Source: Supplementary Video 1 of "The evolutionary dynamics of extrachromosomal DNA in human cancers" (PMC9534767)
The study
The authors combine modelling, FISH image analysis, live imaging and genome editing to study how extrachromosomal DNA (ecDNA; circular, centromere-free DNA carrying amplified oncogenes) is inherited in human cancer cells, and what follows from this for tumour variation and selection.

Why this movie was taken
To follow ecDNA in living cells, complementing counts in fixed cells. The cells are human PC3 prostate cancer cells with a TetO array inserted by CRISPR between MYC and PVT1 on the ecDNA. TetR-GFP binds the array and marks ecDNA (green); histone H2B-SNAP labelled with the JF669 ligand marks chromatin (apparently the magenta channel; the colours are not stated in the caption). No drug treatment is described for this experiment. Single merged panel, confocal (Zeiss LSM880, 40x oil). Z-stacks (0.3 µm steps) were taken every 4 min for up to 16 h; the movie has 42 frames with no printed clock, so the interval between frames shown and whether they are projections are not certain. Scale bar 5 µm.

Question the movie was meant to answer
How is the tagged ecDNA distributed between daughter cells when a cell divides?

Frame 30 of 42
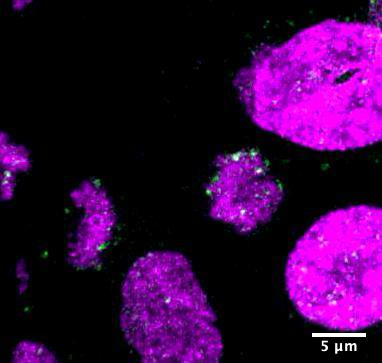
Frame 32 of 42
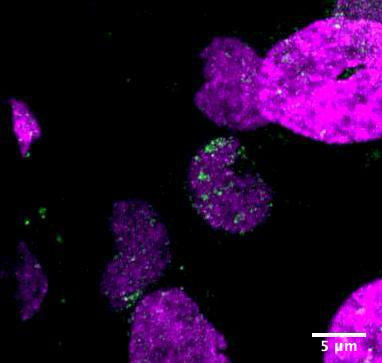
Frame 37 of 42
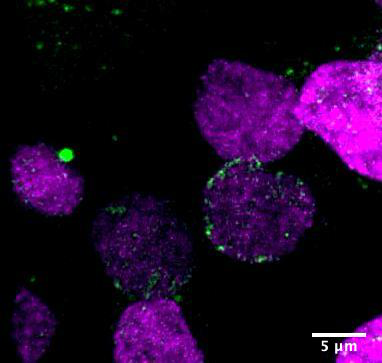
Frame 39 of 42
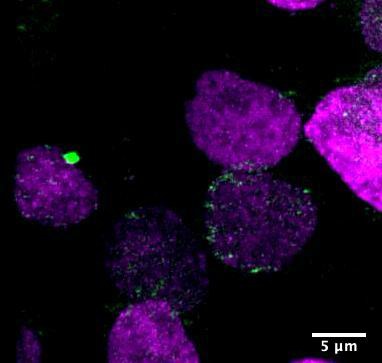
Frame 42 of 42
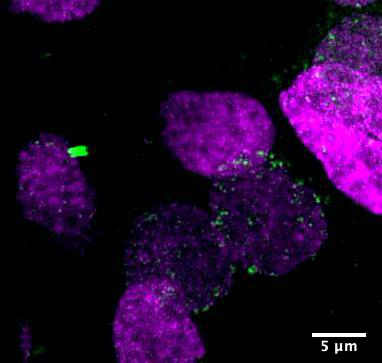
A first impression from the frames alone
After division, ecDNA forms a peripheral shell in one daughter but not clearly in the other. Seen: as the richer daughter rounds up, its brighter TetR-GFP foci line the nuclear rim and stay there to the end. The sister, from the same division and of similar size, shows small end groups and scattered specks. The interphase mother showed foci through the nucleus with no such rim. Known: ecDNA-like circles can sit at the chromosome periphery in mitosis. Inference: circles left outside the chromosome mass may be trapped beneath the new envelope, delaying their return to the interior, perhaps more strongly when many circles are clustered. MYC transcription in early G1 could then differ between sisters for reasons of position as well as dose. Nuclear tilt and the low signal of the sister are serious alternatives.

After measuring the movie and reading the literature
Cancer DNA circles line a newborn nucleus
In one filmed cancer-cell division, the daughter with more oncogene-carrying DNA circles had them along its nuclear edge for close to an hour while the mother's lay inside; such edge placement in new cells was already described, and that the sister truly lacks it is not shown.

What cannot be tested comes first. This is one division in one 2D movie: there are no z-stacks, envelope marker, cell-cycle marker or second movie. Cause and 3D position are therefore untested.

What is seen: in 1 of 1 ecDNA-richer daughter, tagged circles lie along the nuclear edge. In the outer 30% of projected area, where uniform scatter puts 30%, she has 50% (178/353) or 60% (128/213) of foci, depending on threshold; 9 of 11 frames differ from random, from frame 34 on. A tighter outline gives 46-53%. Her mother had 10-13%. The arc is a crescent, biased towards the sister (60-63%), and visible by eye.

The contrast with the sister is not secure. She shows 38-39%, never significant in any frame, from only 9-19 foci per frame. Thinned to her count, the rich daughter is clearly more peripheral in only 2 of 10 frames at one threshold and 4 of 10 at another; in two frames the order reverses. Only the eight brightest foci favour a difference (75% v 35-38%). Her nucleus is dimmer, and her brightest groups lie at or near two ends.

The proposed mechanism, circles left outside the chromosome mass and trapped by the new envelope, also lacks support here. With tight outlines the rich daughter had 30%, 32%, 9% and 27% in frames 29-32. The rim appears as the nucleus rounds and expands. A different viewing angle could hide an earlier ring, but it was not seen.

The edge placement itself is ordinary. PMC3206950 states that double minutes are peripheral in G1 and move inward in early S. The source paper does not discuss position, yet its Fig. 1e, 02:54 panel, is frame 35 of this cell and shows the rim. Its Fig. 1b shows newly divided pairs in which, by eye, both sisters have edge foci in some lines, against a sister-specific rule. Fig. 1e stamps imply 6 min per frame, not the 4 min in Methods, so significant rim frames 34-42 span about 48 min.

Readings against the measure itself: nuclei with few foci gave erratic values up to 100%, and a neighbour touching the rich daughter gave 62-67%. Nuclei with at least 20 foci, other than the rich daughter, stayed at 7-38%, apart from one cut by the border with 18 foci at 61%.

Verdict: edge bias in one newborn nucleus is real in projection and of a known kind. Sister-specific retention (8%) and any effect on MYC transcription are unproven.

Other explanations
(1) True sister difference caused by dose or clustering: about 10%. For: brightest-8 test. Against: 1 pair, few sister foci, count-matched test clear in only 2-4 of 10 frames, sister more dimly labelled or deeper; Fig. 1b shows edge foci in both sisters of some pairs.
(2) Projection or optical section creates the rim: about 10-15%. For: no z data; a spherical surface would project about 55% into this zone, so ring, shell and slice are not separable (inference). Against: solid filling projects below 30% (inference), as the mother does.
(3) Foci just outside the nucleus or belonging to a touching neighbour: about 10%. For: cytoplasmic specks exist; neighbours touch from about frame 36 to 42. Against: the arc is seen on free edges in frames 33-35 too.
(4) Trapping beneath the new envelope specifically: untested; anaphase measurement does not support it, though an end-on view could hide it. Effects on MYC transcription: untested, no RNA data.

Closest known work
Nearest opened: PMC3206950: double minutes stick to chromosome arms in mitosis, lie at the nuclear periphery in G1 and move inward in early S, citing Itoh & Shimizu 1998 and Shimizu 2001 (originals not read). Same: edge placement after division. What is left as new: only a live view in one PC3 daughter with minute-scale build-up (frames 32-36), and an unproven sister contrast. Also opened at passages: PMC11541006 (hubs co-segregate), PMC12857182, PMC13364683, PMC12727538: mitotic tethering and fate of untethered circles; no early-G1 rim in the passages read. PMC8535887 and PMC7765419: no positional passage found. Not readable: PMC8831456 (Yi), PMC12233203 (Nichols), so they could contain it.

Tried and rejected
Count-matched subsampling did not secure the sister contrast. Tight-mask test for a rim already present in anaphase: negative, 9-32%, agreeing with the looser masks, 20-29%. Prometaphase frames 10-11 gave 23-36%, metaphase 27-28 gave 16-31%: no clear mitotic rim. The upper neighbour as a GFP-poor control (62-67% rim, 58 and 36 foci) goes against the method at low counts; probably contaminated by the touching rich daughter, so rejected. Left-edge nucleus not accepted as a repeat. Sister masks in frames 39 and 42 are poor (dim H2B, overlap).

